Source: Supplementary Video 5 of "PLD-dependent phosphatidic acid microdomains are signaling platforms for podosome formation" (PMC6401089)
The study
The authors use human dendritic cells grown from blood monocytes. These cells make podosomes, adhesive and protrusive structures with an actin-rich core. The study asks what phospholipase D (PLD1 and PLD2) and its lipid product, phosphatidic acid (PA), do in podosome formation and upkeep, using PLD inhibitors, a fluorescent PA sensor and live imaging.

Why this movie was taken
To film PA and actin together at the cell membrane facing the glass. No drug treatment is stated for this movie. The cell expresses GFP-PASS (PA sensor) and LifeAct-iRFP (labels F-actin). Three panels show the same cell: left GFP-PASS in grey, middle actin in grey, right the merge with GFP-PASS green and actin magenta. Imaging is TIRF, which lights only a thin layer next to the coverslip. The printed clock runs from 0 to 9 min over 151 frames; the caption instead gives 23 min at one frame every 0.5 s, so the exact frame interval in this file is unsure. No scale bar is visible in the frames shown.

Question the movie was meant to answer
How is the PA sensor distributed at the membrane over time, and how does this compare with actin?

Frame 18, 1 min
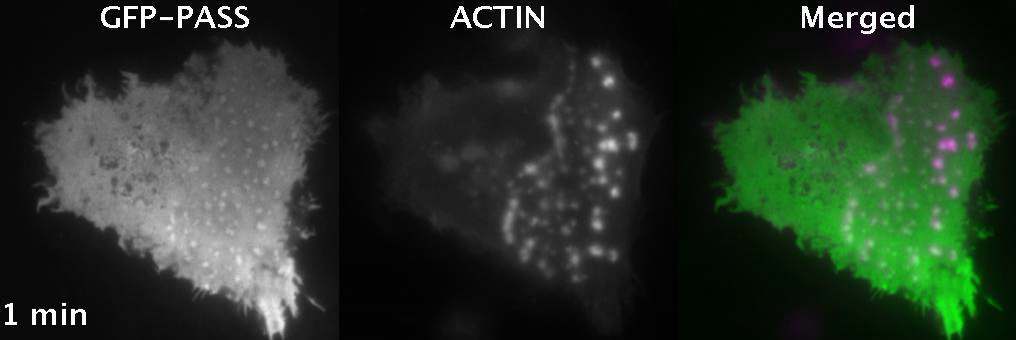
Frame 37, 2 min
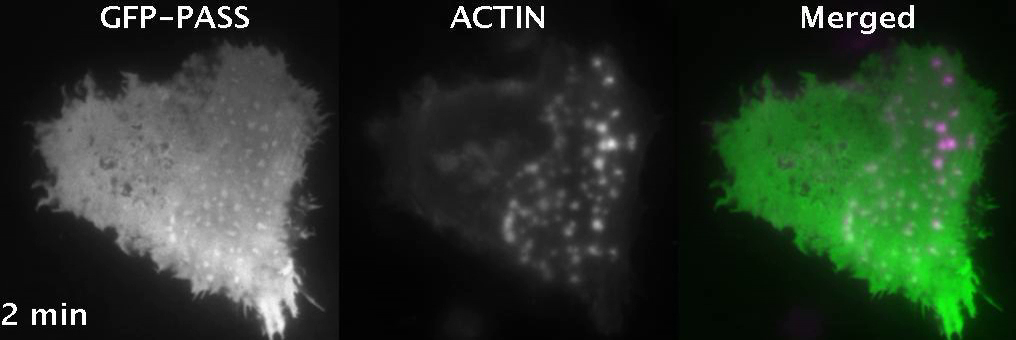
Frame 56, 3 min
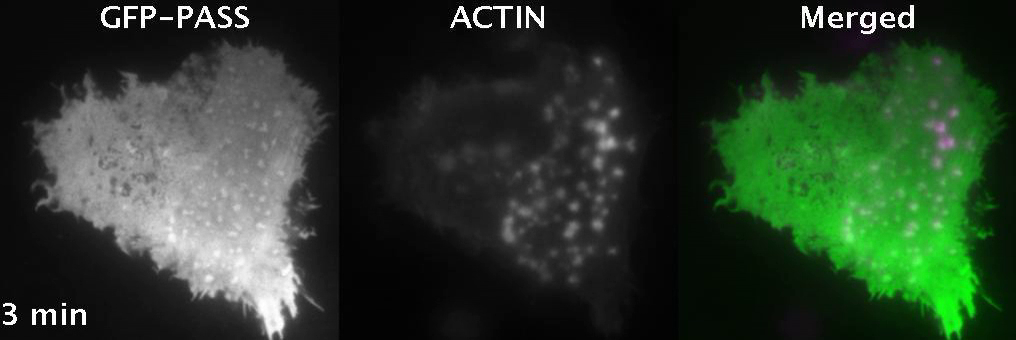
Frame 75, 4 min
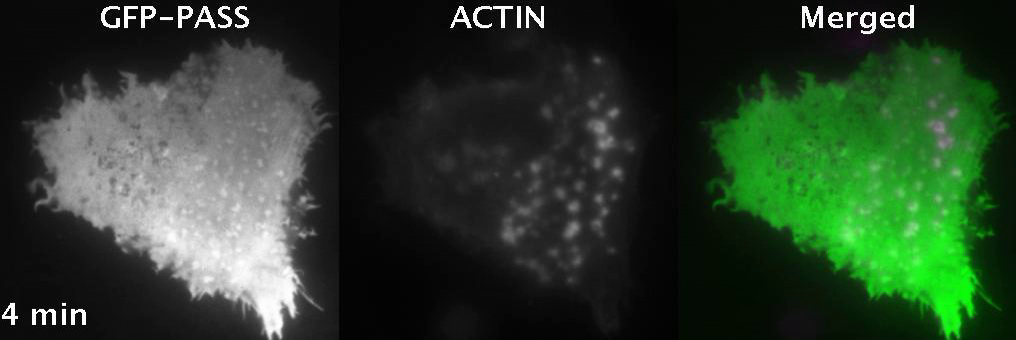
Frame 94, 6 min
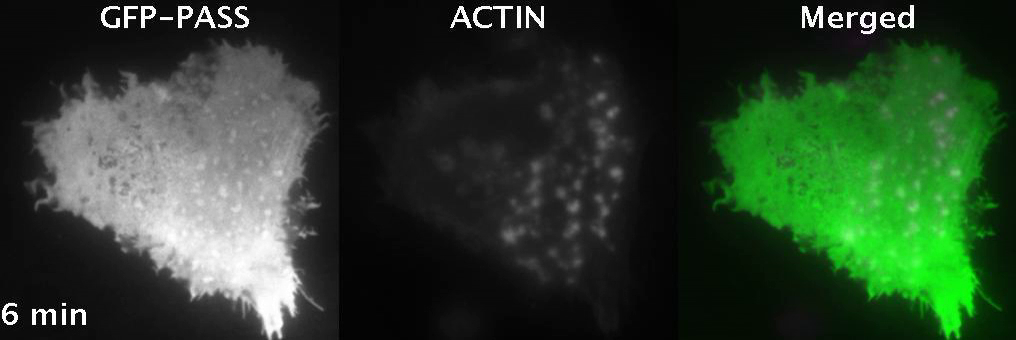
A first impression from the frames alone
PA-sensor spots follow the actin of individual cores and may lead it slightly. Seen: PASS spots rise and fall with LifeAct at several separate sites; the lower inner row carries some of the clearest PASS spots from about frame 13 to 56, then loses them as its actin loosens. The earlier analysis in the notes found PASS level with or slightly ahead of actin, by an amount too small to fix order. Established: PA can promote PIP2 synthesis and recruit actin regulators. Inference: a true lead would make PA an early step in core growth. Membrane pressed to the glass before actin builds could give the same pattern.

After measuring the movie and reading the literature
Lipid-sensor spots track podosome cores; no fixed order
In all four dendritic cells examined, spots of a phosphatidic acid sensor brightened and faded with podosome actin on average, but the sensor changed before actin in only two of the four, and the paper already reports the link and leaves the order open.

What could not be tested comes first: there is no PA-dead sensor, no neutral membrane marker and no raw registered data, so whether PA drives core growth cannot be decided here.

What is seen: podosome cores in this dendritic cell carry a spot of PA sensor whose strength tends to rise and fall with the core's actin. After correcting for bleaching, saturation and a two-pixel channel offset, 71% of 68 tracked cores correlate above 0.3 (mean 0.42). With slow trends removed it is 63%, against 13-25% when the sensor is sampled ten pixels away. Single traces wander so much that one core proves little: mismatched pairs have an SD of 0.40. At the sites named, 11 of 14 outer-margin tracks follow actin, but only 2 of 6 in or near the lower inner row do; 3 of the other 4 reach near-clipped grey levels. The co-variation repeats in 3 of 3 other PASS movies.

The hinted lead is present in this cell on average. Broad-disc tracking gives 2.4 to 3.5 frames and a joint space-time search 2 to 7, roughly 8 to 16 s. Several weaker measurements do not exclude zero, two methods under-recovered an injected shift, and cores split 31 leading, 5 zero, 16 lagging.

The lead does not generalise. With the same search, 2 of 4 untreated cells lead (this one and Video 7) and 2 do not (Videos 8 and 9). On the actin rise, Video 9 untreated goes slightly the other way; on the fall, Video 8 does. In this cell the sensor is earlier on the fall (6.3 frames) than on the rise (2.6), but a clear early fall occurs in only 1 of 4 cells. The estimate also depends on channel alignment. GFP-Akt-PH is depleted at cores (spatial r -0.36; source Fig. 6g), which weakens simple membrane pressing for the co-location but says nothing firm about timing.

The source paper, the nearest known work, already reports the main finding: PA microdomains with 'concerted dynamics' and 'complete correlation' with actin. Its Fig. 7b draws the sensor slightly early in both phases by my reading, and the discussion leaves the kinetics open. Supplementary Fig. S8 was viewed; S7 was not.

Verdict: co-variation confirmed on average and already published; a lead in 2 of 4 cells, not general and without a tested cause. What is left as new is small: the order appears to differ between cells, which raw, registered, controlled data would have to establish.

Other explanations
The remaining 0.3 is shared; artefacts may also cause the cell-dependent offset in the best explanation.
1. PA made before actin in every core, driving growth (0.08). For: rise lead with CI above zero in 2 of 4 untreated cells (main 2.6; Video 7 2.2 [0.9, 3.4]). Against: Video 8 0.6 [-0.3, 1.7]; Video 9 untreated -0.7 [-1.3, -0.1], PASS after actin, and -1.5 [-2.0, -0.9] with no channel shift. No PA-dead control.
2. Optical or geometric order (0.12): membrane reaches the glass early while deeper-reaching red TIRF light keeps registering a core growing upward. Untested. Spatial correlation of Akt-PH with actin at zero shift is -0.36 and source Fig. 6g shows a dip, which weakens membrane pressing for co-location; Akt-PH is not a neutral membrane marker.
3. Misregistration plus moving cores as the whole cause of the lead (0.08). For: lag depends strongly on channel shift in the main cell and in Video 9 untreated, where it runs from +4.7 to the -8 search limit. Against: in the main cell the lead remains at zero shift and with broad discs.
4. Bleaching, saturation or sequential capture (0.02): bleaching would make actin peak earlier, the opposite; near-saturated sites excluded; capture order is worth at most one frame.

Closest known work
Nearest: PMC6401089 (opened, the source). Same: sensor, cells, co-variation. Left over: lag values for untreated cores and the finding that a lead appears in 2 of 4 cells; both come from compressed display movies.
PMC7070051 (opened, only one methods passage returned): podosome-like adhesions with channels aligned to the F-actin maximum; no PA sensor in that passage.
Not opened, openings of abstracts only: PMC3557251 (PLD1/PLD2 loss alters macrophage actin), PMC10202956 and PMC5062568 (podosome height oscillations, correlated flow; relevant to rivals 2 and 3).
Five title/abstract searches returned no paper timing a PA sensor against actin in single podosomes other than the source.

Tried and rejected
Unaligned tracking, replaced after finding the channel offset. Track birth/death averages, too noisy. First space-time runs failed from a bug that emptied the mask; rerun. Pixelwise lag of 7 frames not taken at face value because it scales with assumed registration. In a check the registration search for Akt-PH ran to its limit (4,4), so its core-contrast figure there (0.0004) and its lag are not used. The Akt-PH lag in a check is at the search limit with r ~0.1 and is not interpreted. A check stopped before its synthetic control and other-movie parts; the latter were rerun, the half-time synthetic control was not. Results opposite to a lead in a check: Video 8 fall -1.5 [-2.7, -0.1] untreated and -1.3 [-2.3, -0.5] with PLD1 inhibitor; Video 9 untreated rise -0.7 [-1.3, -0.1]. PLD2-inhibited part of Video 7 viewed, not used for lag.

